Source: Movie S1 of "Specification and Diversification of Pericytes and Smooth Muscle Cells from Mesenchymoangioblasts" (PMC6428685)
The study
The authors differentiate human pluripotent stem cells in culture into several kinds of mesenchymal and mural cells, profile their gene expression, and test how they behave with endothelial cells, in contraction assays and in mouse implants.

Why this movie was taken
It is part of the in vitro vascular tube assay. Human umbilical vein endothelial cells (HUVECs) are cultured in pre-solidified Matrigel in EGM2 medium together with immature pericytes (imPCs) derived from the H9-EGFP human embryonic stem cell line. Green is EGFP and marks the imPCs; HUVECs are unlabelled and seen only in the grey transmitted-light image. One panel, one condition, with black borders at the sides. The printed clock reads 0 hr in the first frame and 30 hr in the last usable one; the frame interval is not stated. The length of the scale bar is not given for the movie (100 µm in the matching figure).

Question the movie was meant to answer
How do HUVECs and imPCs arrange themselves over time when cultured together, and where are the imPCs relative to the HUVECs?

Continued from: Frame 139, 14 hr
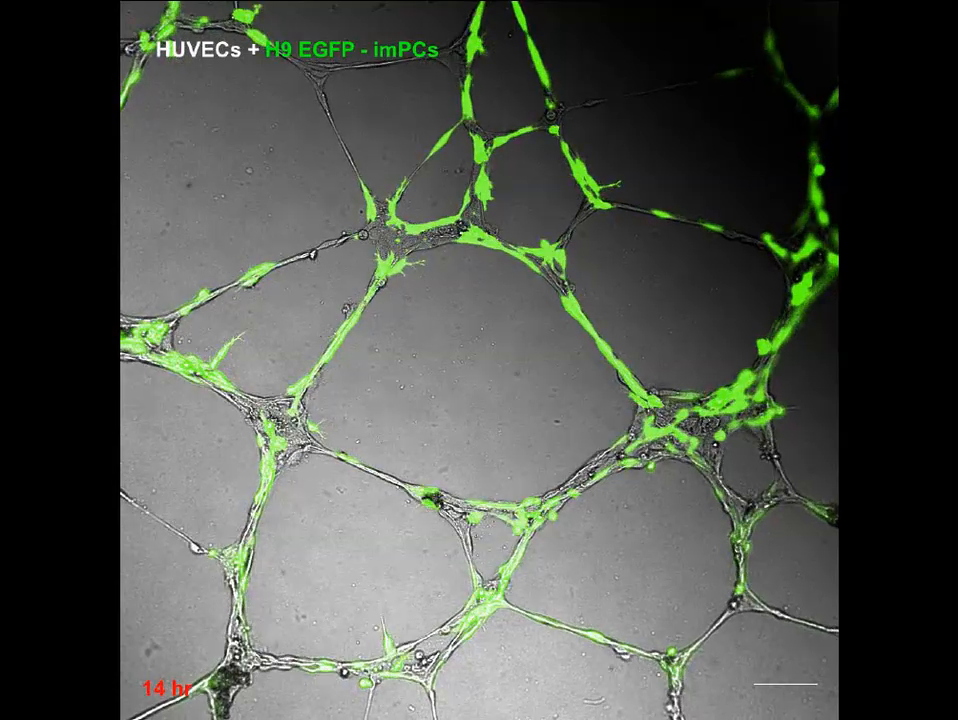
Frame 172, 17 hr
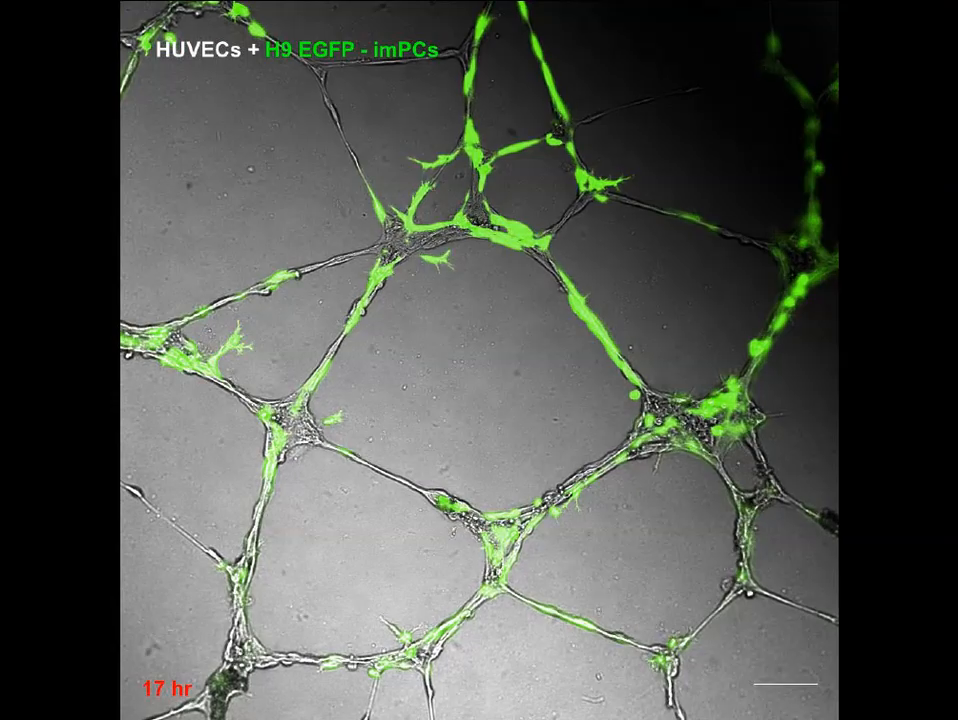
The HUVEC framework still consolidates, while some imPCs begin to leave it. At the upper-left junction, an imPC that had held spikes into the central space stretches outward, then loses its visible attachment late in the interval and lies alone on the gel. A smaller one detaches similarly from the left junction, and another cell's spike becomes branched. This strengthens the idea that spikes probe the gel: matrix adhesion probably sometimes outcompetes HUVEC contact, though extrusion by cord tension is possible.

Other imPCs reassemble. The triangular foot sends a process across the small polygon early on, meeting an imPC from the junction above. Their bridge, with no obvious HUVEC track, then folds onto the arched cord and thickens there, consistent with shortening and mutual adhesion.

Below the central space, HUVEC strands steadily zip together until the triangular opening closes into a web with imPCs across it. On the right, imPC tracts become beaded and uncover more HUVEC web, but the cords persist.

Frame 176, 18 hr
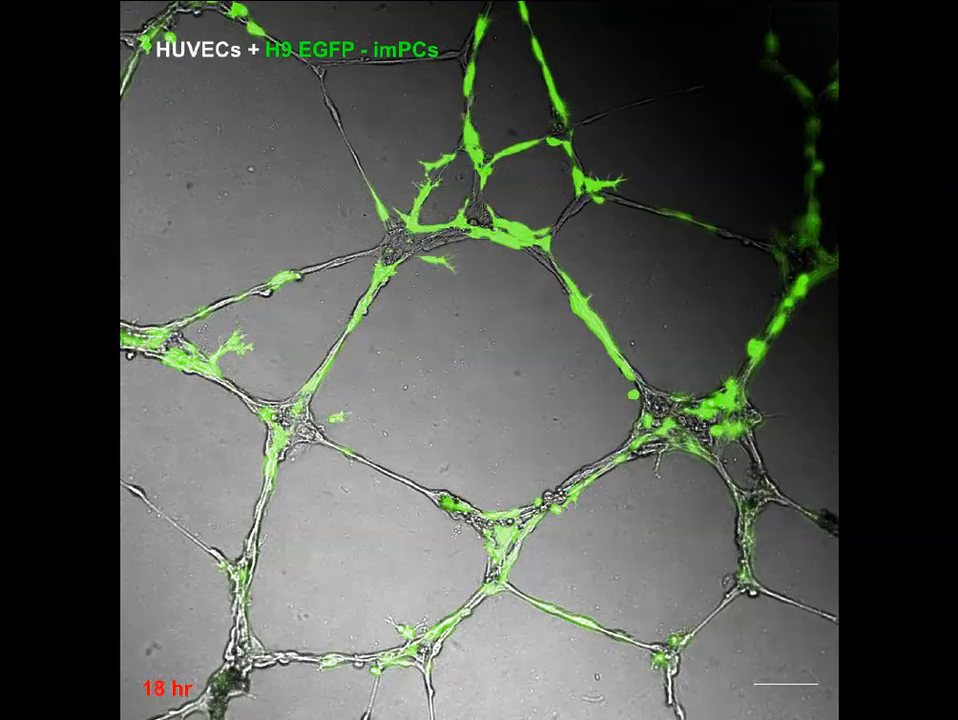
The network has settled into a slow phase: the HUVEC cords hold their layout, while individual imPCs probe and repolarise. The imPC that left the upper-left junction stays on the gel, drawing out into a spindle whose branched fingers point away from the junction and further into the central space. This favours active migration on matrix adhesions over passive extrusion, although cord tension could still have released it. The smaller detached imPC near the left junction moves only slightly outward and remains compact, so separation alone does not ensure polarised spreading.

In the small polygon, the imPC process rising from the upper-left junction steadily lengthens along a faint unlabelled strand, probably HUVEC. The imPC above gradually withdraws its free arm from the neighbouring space, and their tips nearly meet. Guidance by the strand would explain the growth, while the withdrawal shows that protrusions into the gel remain reversible. Whether the two cells will adhere is not yet clear.

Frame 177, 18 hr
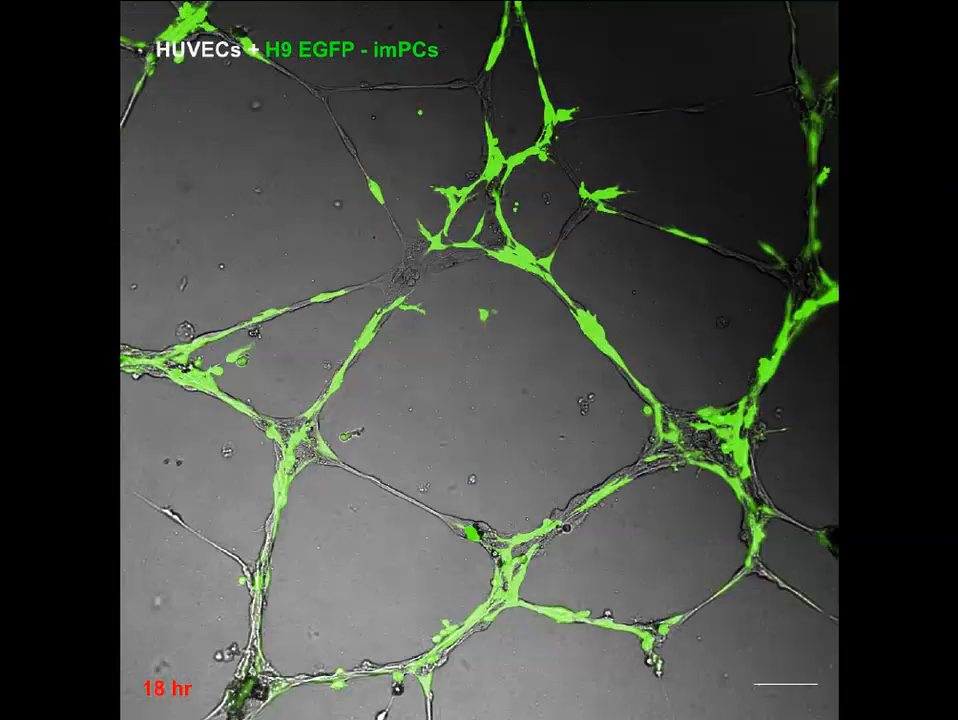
The HUVEC framework keeps its layout, but the imPCs on it have clearly redistributed. The field, focus and brightness jump within the same printed hour, and a companion culture with HUVECs and imSMCs jumps at the same point, so recording was probably interrupted and the elapsed time and order of these changes are uncertain.

In the small polygon, the two imPCs whose tips nearly met are now joined, so they probably did adhere. On the right-hand border the beaded imPCs form a more continuous tract, and imPCs extend along the curved cord below the right-hand web. They may have respread on endothelial or matrix adhesions, but sharper focus and stronger EGFP would also make a tract look fuller.

Stretches that lose EGFP are safer evidence. imPCs leave the upper-left HUVEC web barer and draw toward both ends of a short upper cord, which persists as a thin unlabelled strand. This again fits HUVECs carrying continuity. A compact lone imPC now lies deeper in the central space, while a spiky imPC sits on the cord beside the upper-left junction. Either could be the earlier migrant, so its fate is unknown.

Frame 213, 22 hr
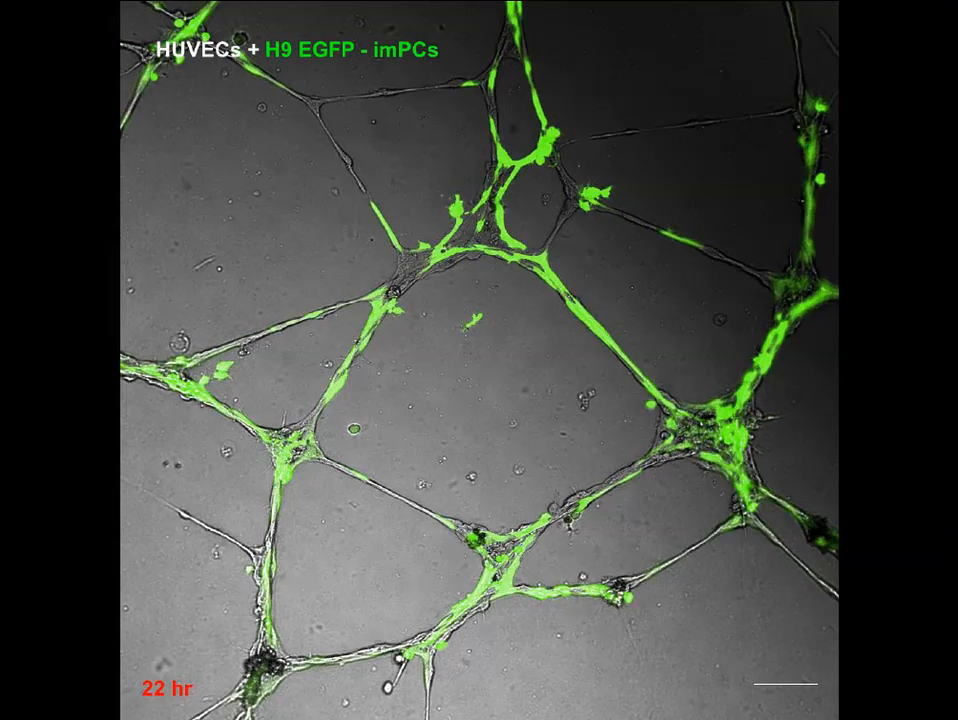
The network is closing its smaller spaces under tension while imPCs flatten along the HUVEC cords. Below the right-hand web, the lower branch point climbs steadily toward the web, and the node holding dark, granular cells is drawn inward. The curved border shortens and the space loses about two-fifths of its area, as expected if HUVECs and imPCs pull on shared junctions and cords zip together. The large central space hardly changes, so this is coarsening rather than uniform shrinkage. The forces of the two cell types cannot be distinguished here.

imPCs follow the scaffold. On the sloping cord, the bulging imPCs smooth into a slender tract, and a spindle on the upper-left cord elongates downward to the junction. The bared HUVEC web there narrows as imPCs close in from both sides. Others spread across the right-hand web, so its exposure was reversible.

Off the cords, the lone imPC extends and retracts branched fingers but moves little, so protrusion alone does not sustain migration. The small cell near the left junction rounds up, perhaps from poor adhesion or declining viability.

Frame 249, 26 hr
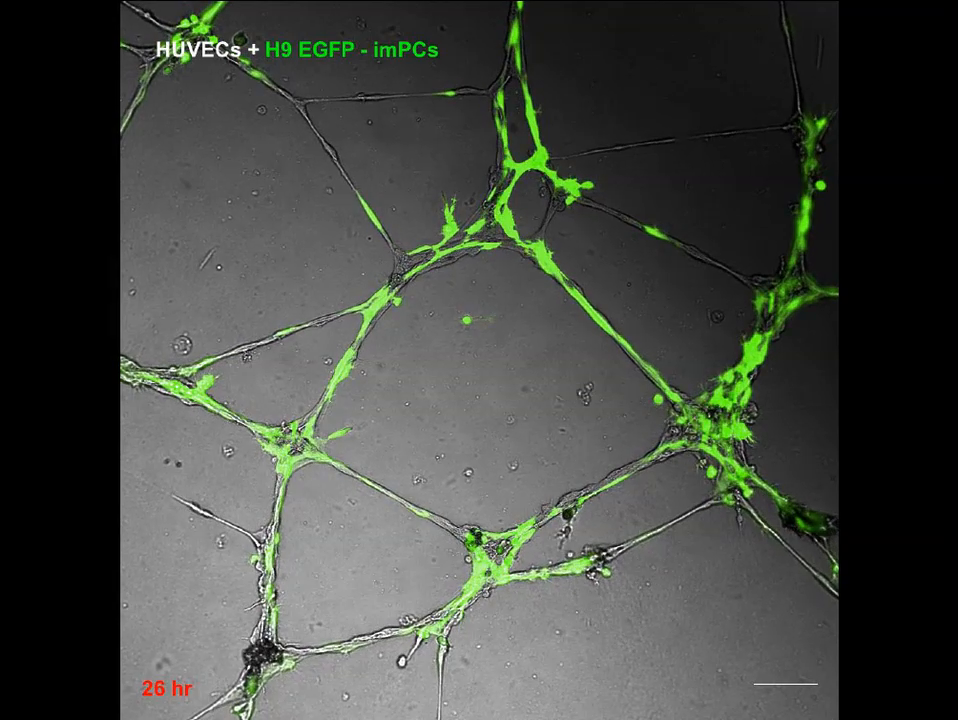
The network keeps coarsening, and its smallest polygon closes fastest in proportion, losing about three-quarters of its open area while the central space widens slightly. The imPC cluster on that polygon's right side is drawn inward and its process meets the node above, covering a HUVEC side that had been bare. Shared tension plus imPC adhesion would explain this. Below the right-hand web, the branch point and dark-celled node keep moving toward the web, and that space roughly halves.

A HUVEC strand crossing the upper right space becomes visibly continuous with the same upper node. It had already spanned that space at 18 hr, and its gaps come and go in different places, so it has probably drifted back into focus rather than newly extended.

imPC coverage stays dynamic: on the right-hand border, imPCs bunch toward the web and leave thinly covered cord below the upper junction.

Off the cords, outcomes diverge. The lone imPC collapses to a ball with a thin trailing fibre, suggesting lost adhesion. The small rounded cell respreads and elongates toward the left junction, so declining viability, which I suggested at 22 hr, is now unlikely.

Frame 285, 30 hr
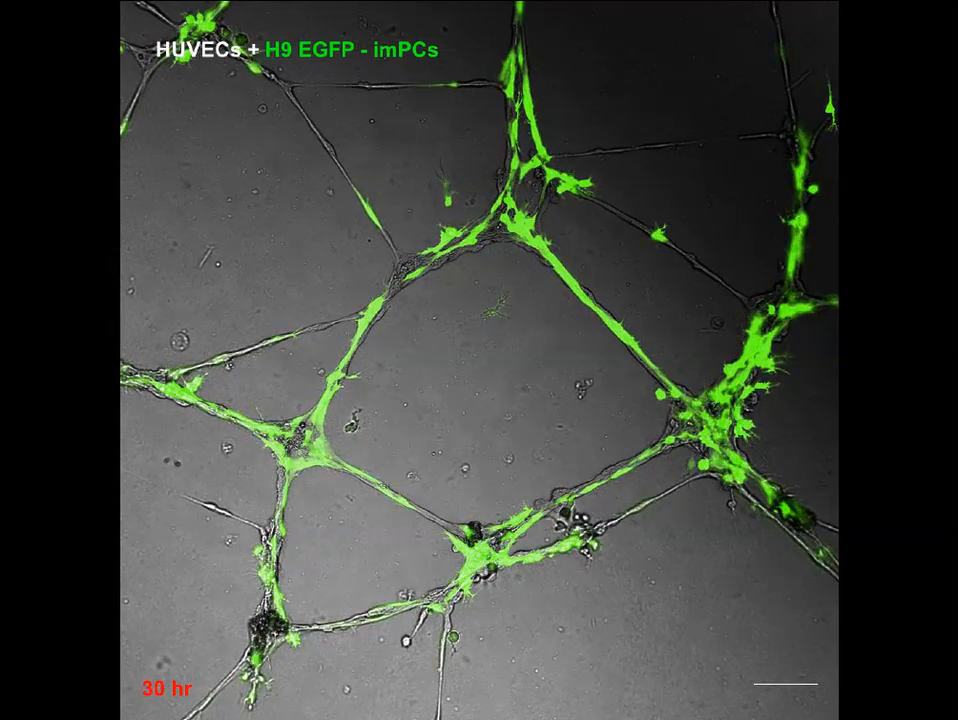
The network is still contracting, and its small upper polygon has nearly collapsed. HUVEC-lined borders draw together there while the imPC coating on its left breaks midway, again suggesting that cord continuity does not require continuous imPC cover. Below the right-hand web, the branch point and dark-celled node keep shifting toward it.

imPCs on the cords become spikier. A spindle on the sloping upper-right HUVEC strand gradually shortens into a compact, fingered cell, and others bristle from the web. One leaves the right-hand border, and another leaves the cord near the upper-left junction, perhaps as matrix adhesion outcompetes cord contact.

The HUVEC strand crossing the upper right space loses visible continuity late, without clear recoil, so defocus may explain the gap.

I was wrong to dismiss declining viability: the small cell near the left junction becomes granular and nearly loses EGFP, suggesting death. The lone imPC respreads but dims. Most imPCs nevertheless remain along HUVEC cords at 30 hr.

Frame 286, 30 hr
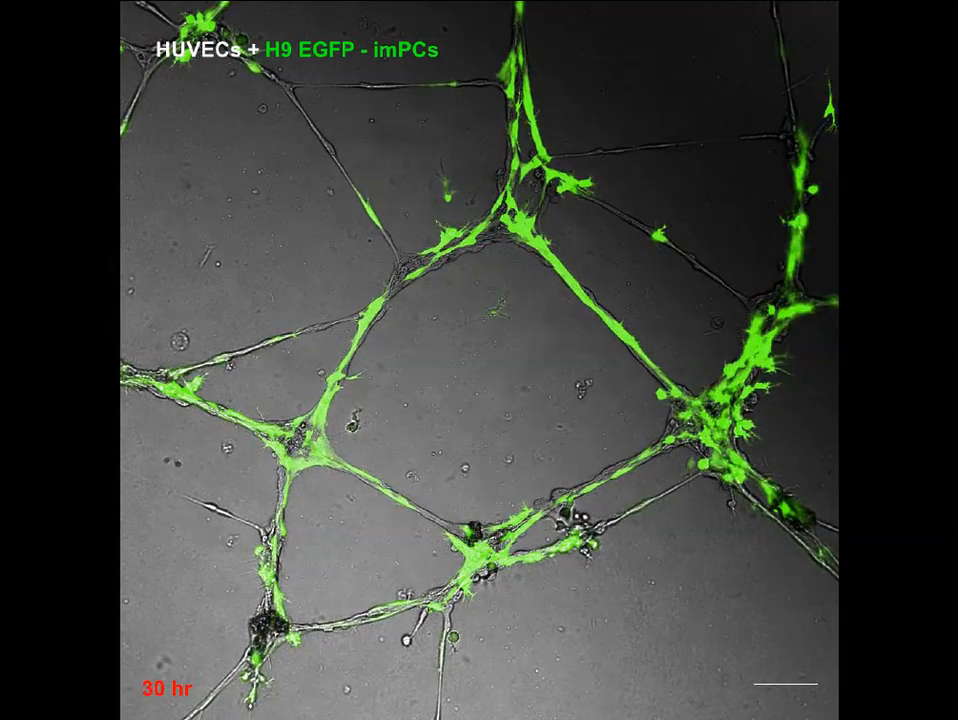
The system did not visibly change over this short interval within the same printed hour: the HUVEC cords hold their layout and the imPCs keep their positions along them. The network's contraction is therefore too slow to show here, which does not mean it has stopped. The gap in the HUVEC strand crossing the upper right space also persists, and neither side recoils. Earlier gaps in this strand closed again, so a defocused stretch is more likely than a break.

This closing state answers the movie's question: most imPCs lie along HUVEC cords or gather at their junctions, while a few remain on the gel and several endothelial stretches have little or no imPC cover. The arrangement resembles the position of pericytes beside vessels in vivo. However, EGFP marks only the imPCs' origin, and this view cannot establish lumens, mature pericyte identity or vessel stabilisation. Without a HUVEC-only culture, the imPCs' contribution to network persistence also remains untested.

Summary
HUVECs on Matrigel, a basement-membrane gel, build the continuous framework, while imPCs attach to it, bridge gaps and keep rearranging. At 0 hr HUVECs already form thin, incomplete cords, and many imPCs are still round. By 4 hr HUVECs outline a polygonal mesh, and most imPCs have elongated into tracts along it; separate round imPCs fall from about 50 to about 12. From 5 to 9 hr, links form, part and re-form, as expected if contractile cells compete for anchorage. By 11 hr parallel cords have zipped together, some junctions have become HUVEC webs, and imPC tracts break up over intact endothelial cords. From 14 to 18 hr imPCs crawl, merge and sometimes move onto the gel. From 22 to 30 hr branch points draw together and smaller spaces shrink, the smallest almost to nothing, while the large central space persists and imPCs compact, respread and grow spiky. Actomyosin tension and adhesion would explain this coarsening, and endothelial PDGF-BB, which drives pericyte recruitment to endothelial tubes in other cultures (PMC11219904), might help position imPCs, but force and signalling were not measured.

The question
The two populations assemble into one shared network, with most imPCs lying along HUVEC cords or gathered at their junctions. They change from scattered, often round cells at 0 hr to elongated tracts by 4 hr. Bare HUVEC cords and webs at 11 and 18 hr show that cover is incomplete and mobile, and the association persists at 30 hr despite a few cells on the gel. In the companion movie with imSMCs in place of imPCs, the cords spanning the field give way and its middle is almost empty by 30 hr, so persistence may depend on the mural partner, although each is a single field and there is no HUVEC-only movie. The movie answers arrangement and relative position clearly at the scale of cords, but only partly at cell scale. This flat view cannot show whether imPCs wrap an endothelial tube, lie beside it or intercalate, and dim transmitted light hides some HUVECs early.

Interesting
First, thin cords, such as two at the upper left that carry at most one imPC each at 18 and 30 hr, persist with little imPC cover, whereas many thick cords carry plenty. imPCs may thicken cords or simply prefer thick ones. I am fairly sure of the pattern, not its cause. Test: label HUVECs, vary imPC dose, ablate imPCs locally and include HUVEC-only cultures.

Second, two imPCs followed on the gel from 18 hr fare poorly by 30 hr: one becomes granular and nearly loses EGFP, the other dims. HUVEC contact may support survival. Confidence is low with two cells, and defocus or bleaching could contribute to dimming. Test: track many cells with a death reporter, with and without HUVEC-conditioned medium.

Third, imPC cover is reversible: a short side of the small upper polygon loses its imPCs by 18 hr, persists as bare HUVECs and is covered again by 26 hr. This may reflect cycles of contractility and spreading; confidence is moderate for reversibility, low for mechanism. The fuller right-hand border at 18 hr is weaker evidence, because focus and brightness jump there. Test: image myosin activity while inhibiting ROCK selectively in imPCs.

